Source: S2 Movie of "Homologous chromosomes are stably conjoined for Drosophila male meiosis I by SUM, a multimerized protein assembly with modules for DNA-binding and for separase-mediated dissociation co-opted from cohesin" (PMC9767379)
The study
Drosophila melanogaster males pair homologs into bivalents without crossovers, using the proteins SNM, UNO and MNM. UNO carries a cut site for the protease separase. The authors study how these proteins work, using biochemistry and live imaging of spermatocytes released from testes.

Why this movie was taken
It follows one spermatocyte through the first meiotic division. The cell lacks normal UNO (uno null) and instead expresses UNO-TEV-EGFP (green), in which the separase site is replaced by three TEV protease sites. No TEV protease is present. His2Av-mRFP (magenta) marks chromosomes; its display was adjusted over time. Frames are maximum projections of spinning disk confocal z-stacks, one every 45 s, at 25°C. The printed clock (h:min:s) runs from 0:00:00 to 1:27:00. Scale bar 3 µm. The same sequence plays three times: first with settings that do not saturate the strong green dot on the XY bivalent, then with green enhanced to show weak dots on autosomal bivalents, then enhanced green alone in grey.

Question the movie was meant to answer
How do the UNO-TEV-EGFP signals and the chromosomes behave during meiosis I in this genotype?

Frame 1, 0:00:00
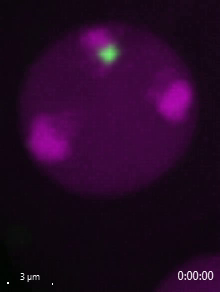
This primary spermatocyte is preparing for meiosis I, when homologs must stay paired until the spindle has bi-oriented each bivalent, then let go together at anaphase. Drosophila males make no crossovers, so SNM, MNM and UNO provide the link instead. Other work places these proteins strongly on the XY pair, at the rDNA repeats where X and Y pair, and weakly on the autosomes. Separase, activated by the APC/C once the bivalents are properly attached, would normally be free to cut UNO at anaphase onset. Here the only functional UNO lacks that site, and with no TEV protease present nothing should cut its replacement. The cell therefore tests whether homologs can part if UNO stays whole.

The cell is still in late prophase I. Unincorporated His2Av-mRFP fills a round nucleus about 12 µm across with a sharp edge, so the nuclear envelope still acts as a barrier. Chromatin sits in three separate, loosely condensed territories at the nuclear periphery, as expected for the two large autosomal bivalents and XY. The tiny fourth-chromosome bivalent is not seen; it usually lies with XY and holds too little His2Av-mRFP to show (PMC7529252). UNO-TEV-EGFP forms one compact focus beside the smallest mass, identifying it as XY and showing that the altered protein still localizes there. Autosomal dots are not visible at this display setting, which does not mean they are absent.

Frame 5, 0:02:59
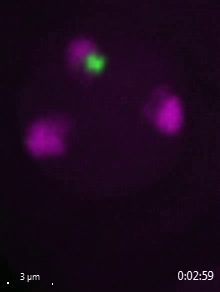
The spermatocyte has entered prometaphase I: its nuclear envelope has stopped holding proteins in. Unincorporated His2Av-mRFP fills the nucleus at the start, is clearly lower by 0:01:29, and has lost about two thirds of its excess over the cytoplasm by 0:02:59. The cytoplasm brightens slightly while chromatin stays bright, which fits leakage better than a display change alone. A faint round outline remains, consistent with other work showing that fly spermatocytes keep membranes around the nuclear region after permeability is lost. The neighbouring nucleus fades too, perhaps because sister spermatocytes of a cyst enter division nearly together. CDK1-driven loss of the nuclear barrier is the probable cause.

The bivalents remain three separate masses, but have tightened a little and shifted slightly; XY has moved inward from the nuclear edge. Condensation and loosening from the envelope are likelier causes than spindle pull, because in other work microtubules reach the kinetochores only about 5 min after the barrier fails (PMC5957430). UNO-TEV-EGFP remains a single compact focus on XY, so envelope opening does not remove it.

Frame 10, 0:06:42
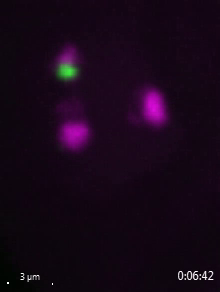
The spermatocyte is in prometaphase I, and its bivalents have begun the larger movements expected when spindle microtubules capture kinetochores; in other work kinetochore jumps start about 5 min after the nuclear barrier fails (PMC5957430). One autosomal bivalent drifts slowly until about 0:04:28, then shifts faster, ending roughly 2 µm further inward. The other moves inward by about 1 µm, and the two autosomal masses now lie about 6 µm apart instead of 8 µm. XY pivots mainly in the last 45 s, carrying its UNO-TEV-EGFP focus about 1 µm. Such an abrupt turn suggests pulling on a kinetochore rather than passive drift, although the microtubules are unlabelled and some rotation of the whole cell cannot be excluded. The three bivalents share no plate yet, so attachments are probably still being tested.

The chromatin masses also become smaller and denser, consistent with continuing condensation; the adjusted display makes their brightness a weaker guide. UNO-TEV-EGFP stays as one compact focus on XY throughout these movements, with no sign that the linkage there is opening.

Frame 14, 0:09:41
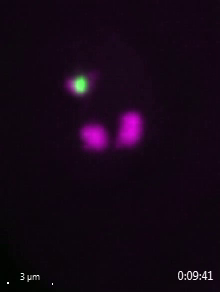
The bivalents are congressing: prometaphase I is gathering them toward a common region, where a metaphase plate could form. The two large autosomal bivalents stay about 5.5 µm apart until 0:08:11, then close to about 2.5 µm by 0:09:41, each moving and turning. This late burst, at roughly 1 µm per 45 s or a little more for each bivalent, fits microtubule-driven transport better than drift. Because they also converge on each other, rotation of the cell within the image plane cannot explain it, although tilting in depth could shorten the projected distance. XY moves inward too, but remains over 3 µm from the autosomes, so alignment is incomplete.

XY also swivels. Its UNO-TEV-EGFP focus moves around the chromatin, and from 0:08:56 a second, fainter chromatin lobe lies on the opposite side. X and Y may now be drawn to either side of their pairing site, as early bi-orientation would do, though projection could produce this view. The focus stays single and compact, giving no sign that the linkage is failing.

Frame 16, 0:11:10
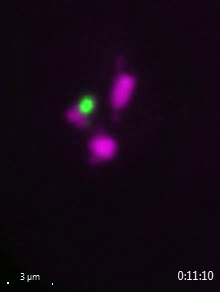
The bivalents are still in prometaphase I, making large chromosome movements as attachments are tested. The gathering reported last time was transient. One autosomal bivalent moves about 3 µm in 45 s, the fastest shift so far, while the other moves about 1 µm the opposite way, widening their gap from 2.5 to 5 µm. Both then partly return, to about 4 µm apart. Such quick reversals fit microtubule capture and re-capture, or motor-driven sliding.

The fast-moving bivalent now extends a thin, faint chromatin tail from each end along its long axis. The other is more compact, with small protrusions on opposite sides. Centromeric regions are probably being drawn toward opposite poles, so bi-orientation may be starting, with the autosomal homologs still joined.

XY moves inward by over 1 µm in the last 45 s, but its second lobe is no longer visible, weakening the case for early XY bi-orientation. Its main UNO-TEV-EGFP focus stays compact; a dim patch at the far end of the XY chromatin may be additional UNO signal.

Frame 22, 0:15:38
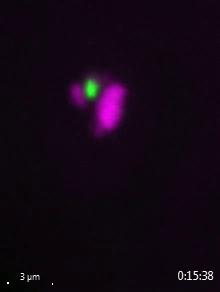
The spermatocyte is completing congression: its two autosomal bivalents have come together, and XY has joined them closely enough to form a probable metaphase I-like group. The autosomes are still about 4 µm apart at 0:11:55, then meet by 0:12:40, each travelling more than 1 µm. Unlike the earlier transient approach, they stay together for the next 3 min as one elongated mass that only rotates slightly. Fast transport followed by a steady position fits opposing kinetochore pulls coming into balance, although the spindle is unlabelled and the bivalents could still be separated in depth.

XY shifts alongside, its main chromatin now about 2.3 µm from the autosomal mass. Faint chromatin reappears across the UNO-TEV-EGFP focus from that main lobe, clearest at 0:13:24. This again raises the possibility that X and Y are pulled to opposite sides of their pairing site, but projected autosomal chromatin may contribute. The focus becomes slightly oval, perhaps under tension, yet stays single, so the XY linkage shows no sign of release.

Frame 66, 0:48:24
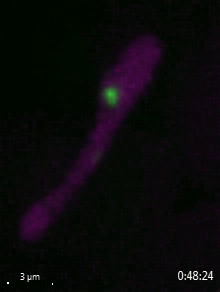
The spermatocyte has gone through anaphase I without freeing its homologs: the spindle pulls the chromosomes poleward, but they remain strung together. XY joins the plate by 0:20:51, and the compact group holds until about 0:26. The autosomal chromatin then lengthens from about 3 to 4.4 µm by 0:27:33, gains a waist, and parts into two opposed masses by 0:29:02. They span about 9 µm by 0:32:01, while XY lags between them with one intact UNO-TEV-EGFP focus whose total signal barely changes from 0:26:48 to 0:39:28. In other work cleavable UNO-EGFP on XY falls to background within about 9 min at this stage (PMC7529252). Separase has probably been activated, but UNO without its cut site resists it.

The gap was probably spanned by chromatin too thin to see, because it fills again from about 0:33:31 and the chromatin is continuous by 0:35:00. It becomes diffuse and smooth-edged, then stretches to about 14 µm by 0:43:11 and 16 µm now, narrowing to a long bridge. The diffuse texture fits telophase decondensation despite failed separation; continued stretching suggests spindle elongation. More chromatin stays at one end, so partition is unequal.

The XY focus persists away from either pole, roughly 20% dimmer from about 0:44, perhaps from bleaching or slow loss. A very faint UNO-TEV-EGFP signal in the bridge may mark autosomal linkage.

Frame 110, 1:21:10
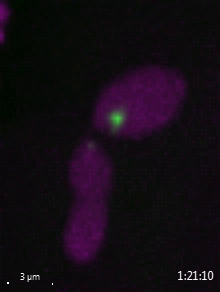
The spermatocyte is exiting meiosis I and building daughter nuclei around homologs that were never properly released. The chromatin stretches only slightly more, to about 17 µm by 0:53:37, while the bridge narrows beside XY. It is a thin neck by 0:59:34, a faint thread at 1:10:00, and fades to near background by about 1:13:43. A cytokinetic furrow probably pinches or tears it, as often happens to such bridges in other work (PMC7529252). The cell boundary is unlabelled here, and a finer strand could persist, because the two tips then lie too close together to resolve one.

On either side, the chromatin broadens into smooth, evenly labelled bodies, as expected when nuclear envelopes re-form and chromatin decondenses. The rest of the bridge is drawn into the smaller, two-lobed nucleus, so partition remains unequal.

UNO-TEV-EGFP stays as one XY focus, now within the larger nucleus, suggesting that X and Y go together. Its total signal stays roughly level from about 0:48 to 1:15, which argues against continuing release. The weak bridge signal persists as a dot near the smaller nucleus's facing tip, supporting uncut autosomal linkage; the break probably occurred elsewhere in the chromatin.

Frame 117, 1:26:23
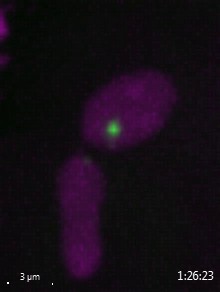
The spermatocyte has settled into an interphase-like state after a failed homolog separation, with little further change. Its two unequal daughter nuclei drift together by about 0.7-1 µm, probably a shift of the whole cell, and no chromatin strand can be resolved between their close tips. The smaller nucleus loses some of its waist, suggesting that its two lobes share one envelope and are relaxing now that spindle forces have gone. Both nuclei keep evenly spread His2Av-mRFP, with no convincing recondensation for meiosis II.

UNO-TEV-EGFP stays on XY as one compact focus in the larger nucleus, nearly an hour after poleward movement began. A faint extension runs from it toward the nuclear edge facing the sister, perhaps UNO on chromatin stretched during anaphase. The weak dot shifts inward at 1:24:53, then returns near the facing tip, so that locus may be mobile, or its nucleus may rotate slightly. Persistence of both signals supports the view that UNO without a separase site outlasts meiosis I and keeps homologs linked.

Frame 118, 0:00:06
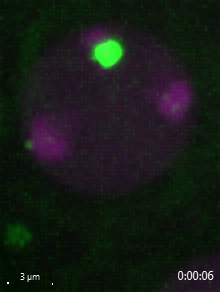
The spermatocyte is back in late prophase I: the sequence has restarted with UNO-TEV-EGFP enhanced, so the collapse from two daughter nuclei to one is not a biological event. The replay shows that the autosomal homologs also carry UNO before division. Small, weak dots lie within both large bivalents, at least two in one and a fainter one in the other. This confirms that their earlier invisibility was a display limit, and it gives the weak dot near the bridge a plausible autosomal origin.

XY still holds far more UNO, probably because the rDNA repeats offer many binding sites; its focus is saturated here, so its apparent size is exaggerated. A small side projection may be UNO on neighbouring chromatin or on the fourth-chromosome bivalent, which usually lies near XY.

The nucleoplasm gives about the same signal as the cytoplasm in this channel, so most detectable nuclear UNO is in the foci, although cytoplasmic autofluorescence makes free protein hard to judge. A spot beside one autosomal bivalent, at the nuclear edge, and a diffuse cytoplasmic patch lie off the visible chromatin and cannot be assumed to be linkages. The spot could also be the fourth-chromosome bivalent, which His2Av-mRFP barely shows (PMC7529252).

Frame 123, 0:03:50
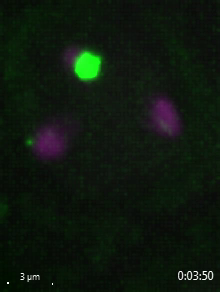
The spermatocyte enters prometaphase I without shedding UNO from its chromosomes. As the envelope becomes permeable, free His2Av-mRFP is already falling by 0:00:51 and has lost over half its excess over the cytoplasm by 0:01:36. UNO-TEV-EGFP remains on XY and on at least one autosomal bivalent, so the retained protein is probably bound to chromatin rather than confined by the nucleus. In that bivalent, two weak dots give way to a short streak toward one end as the chromatin condenses and lengthens. Compaction may bring several linkage sites together, although rotation could align them in projection. The other bivalent's internal signal becomes too faint to count reliably.

The spot beside that second bivalent touches its chromatin edge at 0:00:51–0:01:36 and stays within about 1.5 µm of its centre, so it may be tethered to it; its identity remains uncertain. The cytoplasmic patch drifts away and fades, so it is not a chromosome link.

XY moves inward by about 1.6 µm with its focus whole. Weak UNO over neighbouring XY chromatin disappears by 0:03:05, perhaps hidden behind the saturated focus as XY turns.

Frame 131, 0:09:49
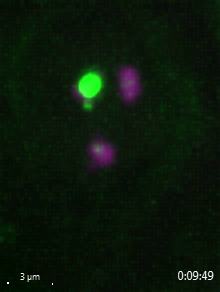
The autosomal homologs still carry UNO while prometaphase I pulls them about, so their weak sites last through the fast movements described earlier. Each bivalent keeps one or two faint UNO-TEV-EGFP dots within its chromatin, although turning and projection make them hard to count. The autosomes come to within about 2.5 µm by 0:09:04, then one jumps about 3 µm in 45 s to lie beside XY. It arrives as one mass with its faint dots, giving no sign that its homologs have separated.

The spot outside the other bivalent follows its chromatin and swings around its edge until it overlaps it at 0:09:04, which strengthens the case for a physical tether. By 0:09:49 only a dot within that chromatin is seen, perhaps the same spot rotated into overlap.

XY also shows a new small UNO dot about 1.4 µm from the centre of its main focus, joined by a faint stalk. Kinetochore pulling may be drawing out UNO-bound chromatin. The dot could equally mark the fourth-chromosome bivalent, which usually lies near XY, carries a weak UNO dot and is nearly invisible with His2Av-mRFP (PMC7529252). The outer spot moving across about 2 µm cannot be excluded.

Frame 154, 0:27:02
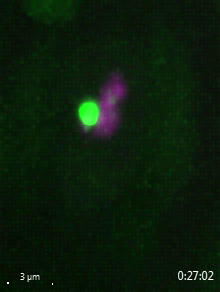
The spermatocyte brings its three bivalents to metaphase I with UNO still on the autosomes, and may be starting poleward separation at the end. The autosomal bivalents join by 0:12:04 and XY closes in, from about 2 µm away at 0:15:48 to 1.4 µm by 0:18:48. The compact group then barely moves until 0:24:02, as expected while opposing kinetochore pulls balance.

Between 0:24:02 and 0:27:02 the autosomal chromatin lengthens from about 3.3 to 4.6 µm and gains a waist. This is probably early anaphase pull: in other work slow stretching of bivalents comes 1-2 min before fast poleward movement (PMC7529252). The two bivalents sliding apart or turning could look similar. Weak UNO-TEV-EGFP lies near the waist, where linked homologs would resist being pulled apart.

The autosomal dots remain faint and shift position, so their number is uncertain. XY keeps one saturated focus, with chromatin appearing beyond it on the side away from the autosomes. The small dot beside XY lasts to 0:11:19 and is gone by 0:12:04, retracted or hidden. A faint extension on the same side at 0:27:02 may be the same site, on mobile XY chromatin or the fourth-chromosome bivalent.

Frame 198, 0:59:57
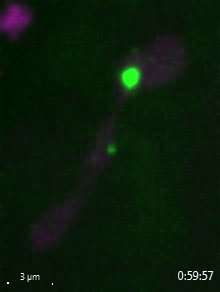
The spermatocyte carries uncut UNO on its autosomes through anaphase I and into telophase, so the links outlast the spindle's pull. By 0:28:31 the autosomal masses have parted along the axis on which they lengthened at 0:27:02, and weak UNO-TEV-EGFP dots lie on either side of XY in the gap. One has just emerged from beside the XY focus, where the faint extension was, so it may be UNO on XY chromatin or on the fourth-chromosome bivalent. The dots become faint or undetectable around 0:34:31–0:37:30, then two flank XY again at 0:38:15, about 1.5 µm away, so that absence was not loss. Two dots enter the bridge by 0:43:29; they run into one elongated spot by 0:48:43 and a brighter, compact dot by 0:53:58, probably by merging, nearly 5 µm from XY by 0:59:57. A fainter dot stays beside XY at the larger mass.

These are probably autosomal links carried toward opposite ends. They could be halves of one split site, but the persistent bridge argues against complete release. The neck forms between XY and the bright dot, where the chromatin may be more easily stretched. XY's focus tapers toward the bridge from 0:48:43, suggesting tension.

A neighbour's compact chromatin stays bright at 0:59:57, supporting real decondensation here.

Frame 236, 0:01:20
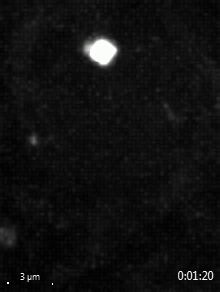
The spermatocyte finishes meiosis I with UNO still on XY and at the weak bridge-derived site, although the chromatin between them gives way. The neck is threadlike by 1:04:26; by 1:09:40 the larger nucleus has a pointed tip facing an apparent gap, and that tip rounds off by 1:14:10. His2Av-mRFP is displayed more dimly here, and the first pass still showed a thread at about this time, so the break is probably a few minutes later. XY and the weak dot stay about 4.3-4.8 µm apart until 1:10:25, then draw together to about 2.6 µm by 1:22:23, so the two nuclei approach once the thread fails. Spindle disassembly and nuclear swelling are probable causes.

XY's saturated area shrinks and the weak dot dims, suggesting bleaching or gradual loss rather than abrupt cleavage. XY's extension grows clearer from 1:09:40, probably UNO on stretched chromatin. The faint dot by the larger mass lies outside its visible chromatin by 1:18:39, so it may not be an autosomal link.

The sequence then restarts: UNO-TEV-EGFP alone, at 0:01:20, again shows XY's side projection, one autosomal streak and the uncertain spot by the other bivalent.

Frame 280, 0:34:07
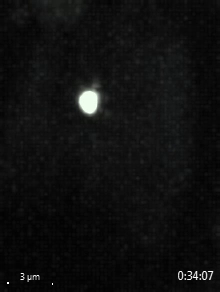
The spermatocyte carries its autosomal UNO through congression into early anaphase I without abrupt loss. At 0:06:33 the uncertain spot has a second dot about 1.2 µm away, with faint signal between them, while the other bivalent keeps its own weak site. By 0:12:31 at least three dots cluster together and no outlier remains, supporting its tether to the bivalent. One dot is clear at 0:17:44 and 0:22:57, about 2 µm from XY, so the other sites are probably overlapping or out of view.

By 0:28:54 two dots lie on opposite sides of XY, about 2.8 µm apart. Poleward pull probably draws distinct links apart, though a split site remains possible. The brighter of the two comes out from beside the XY focus, so it may belong to XY or to the fourth-chromosome bivalent that usually lies there, rather than to a large autosome. Both are faint at 0:34:07, before their return in the earlier pass, so this dimming is not proof of cleavage.

XY's saturated area shrinks mostly before 0:17:44, then changes little across anaphase onset. That timing fits compaction or bleaching better than separase cutting.

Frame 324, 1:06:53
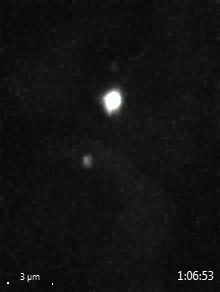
The spermatocyte's autosomal UNO survives anaphase stretching and telophase, and this view resolves how the single bridge dot forms. At 0:39:20 two weak UNO-TEV-EGFP sites lie on one side of XY and a third on the other. The two move off together, reaching about 3.3-4 µm from XY by 0:45:17 while only about 0.6 µm apart. They are one elongated spot at 0:50:30 and a compact dot from 0:55:43, about as bright as the two together, which supports merging, though alignment in projection could contribute. Because they travel the same way, they are unlikely to be cut halves pulled to opposite poles; probably linked chromatin gathers as the bridge condenses or recoils.

XY stays about 4.8-5 µm from this dot between 0:55:43 and 1:01:40, with its focus most pointed toward the bridge at the start of that time, then the distance falls to about 4.4 µm, fitting a loss of tension as the neck thins. The third dot stays about 1.6-1.8 µm from XY until 1:01:40, suggesting a chromatin tether. It then fades and moves away. XY's focus shrinks only gradually, without abrupt cleavage.

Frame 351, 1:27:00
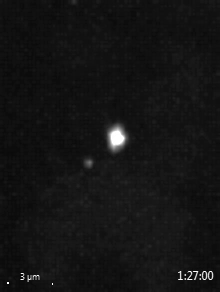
The spermatocyte ends the recording with UNO still in place at XY and at the merged bridge-derived site, almost an hour after poleward movement began and well after the chromatin bridge thinned out of view. Neither UNO-TEV-EGFP signal disappears abruptly. XY's saturated core shrinks a little and the weak dot dims, which fits bleaching or slow turnover better than cleavage.

XY and the weak dot stay about 4.2-4.5 µm apart until about 1:12, draw together to about 2.5 µm by 1:21:03, then hold at 2.5-2.8 µm. Most of the net movement is XY's, probably carried by its nucleus as the spindle disassembles, although XY could also move within it.

XY keeps a short UNO extension on the facing side that lengthens and shortens, probably flexible stretched chromatin. The third, faint dot stays about 2.2-2.5 µm from XY until 1:16:34, then moves off to about 4 µm by 1:19:33 and is lost, so any tether to XY chromatin is loose or gone. The persistence of UNO at XY and the weak site supports separase cleavage of UNO as the normal step that frees homologs, in agreement with other work using UNO with a mutated separase site (PMC7529252).

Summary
Fly male homologs are linked by SNM, MNM and UNO instead of crossovers, and separase cleavage of UNO is proposed to release them at anaphase I. In this spermatocyte the only functional UNO lacks the separase site. Three bivalents start in late prophase (0:00:00), with strong UNO-TEV-EGFP on XY and weak dots on the autosomes. Nuclear permeability rises within the first 1.5 min. The bivalents then make abrupt, reversible movements, probably microtubule-driven, before gathering into a metaphase-like group (about 0:12–0:26). The autosomal chromatin stretches at 0:26–0:27:30 and parts into two masses by about 0:29, with XY lagging. The gap fills again by 0:35, and the decondensing chromatin stays strung between the poles, reaching about 17 µm by 0:53:37. The bridge thins beside XY to a thread and fades to near background by about 1:14, leaving two unequal daughter nuclei. UNO-TEV-EGFP persists on XY and at a weak bridge-derived site to 1:27:00, dimming without abrupt loss.

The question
The movie answers clearly for this cell. XY's UNO-TEV-EGFP total is nearly unchanged across anaphase onset (0:26:48–0:39:28) and the focus lasts throughout. Weak signals survive anaphase (0:28:31–0:59:57, enhanced passes), and one reaches the final frame. The chromosomes congress and are pulled poleward, but fail to separate cleanly: XY lags and a bridge persists (0:35:00–1:12). This supports separase cleavage of UNO as the step that frees homologs, as found before with a mutated separase site (PMC7529252). Companion movies help. With TEV protease and one normal uno copy, the XY dot vanishes as chromosomes part (about 0:38–0:43) and the nuclei separate cleanly. With TEV but no normal UNO, no dot is detected and chromatin scatters into more than three masses, so the altered UNO is needed for linkage. It remains one cell, and separase activity is not reported. Weak dots are also too faint to count reliably or assign to particular homologs.

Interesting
1. Two weak UNO sites travel the same way and become one dot about as bright as both together (0:45:17–0:55:43). Linked regions may coalesce as the bridge recoils. I am moderately sure, since projection could mimic merging. Unprojected z-stacks with tagged autosomal loci would test this.

2. The bridge thins and gives way between XY and the weak dot, with both signals surviving. Chromatin there may yield before the UNO linkage, through tearing, strand slippage or cytokinetic cutting, which is common for such bridges in other work (PMC7529252). The location is fairly secure, the cause is not. Membrane or myosin markers, blocked cytokinesis and a DNA-damage marker would distinguish these.

3. Two weak UNO spots lie off the visible chromatin: one follows an autosomal bivalent in prometaphase (0:00:06–0:09:04), and one appears beside XY (0:09:49–0:11:19), with a dot emerging on the same side at anaphase (0:28:31). Either could be the fourth-chromosome bivalent, which His2Av-mRFP barely shows and which usually lies near XY, or UNO on a thin chromatin loop or an aggregate. I am moderately sure the first is tethered, but not of either identity. A centromere marker and DNA FISH for the fourth chromosome could decide.

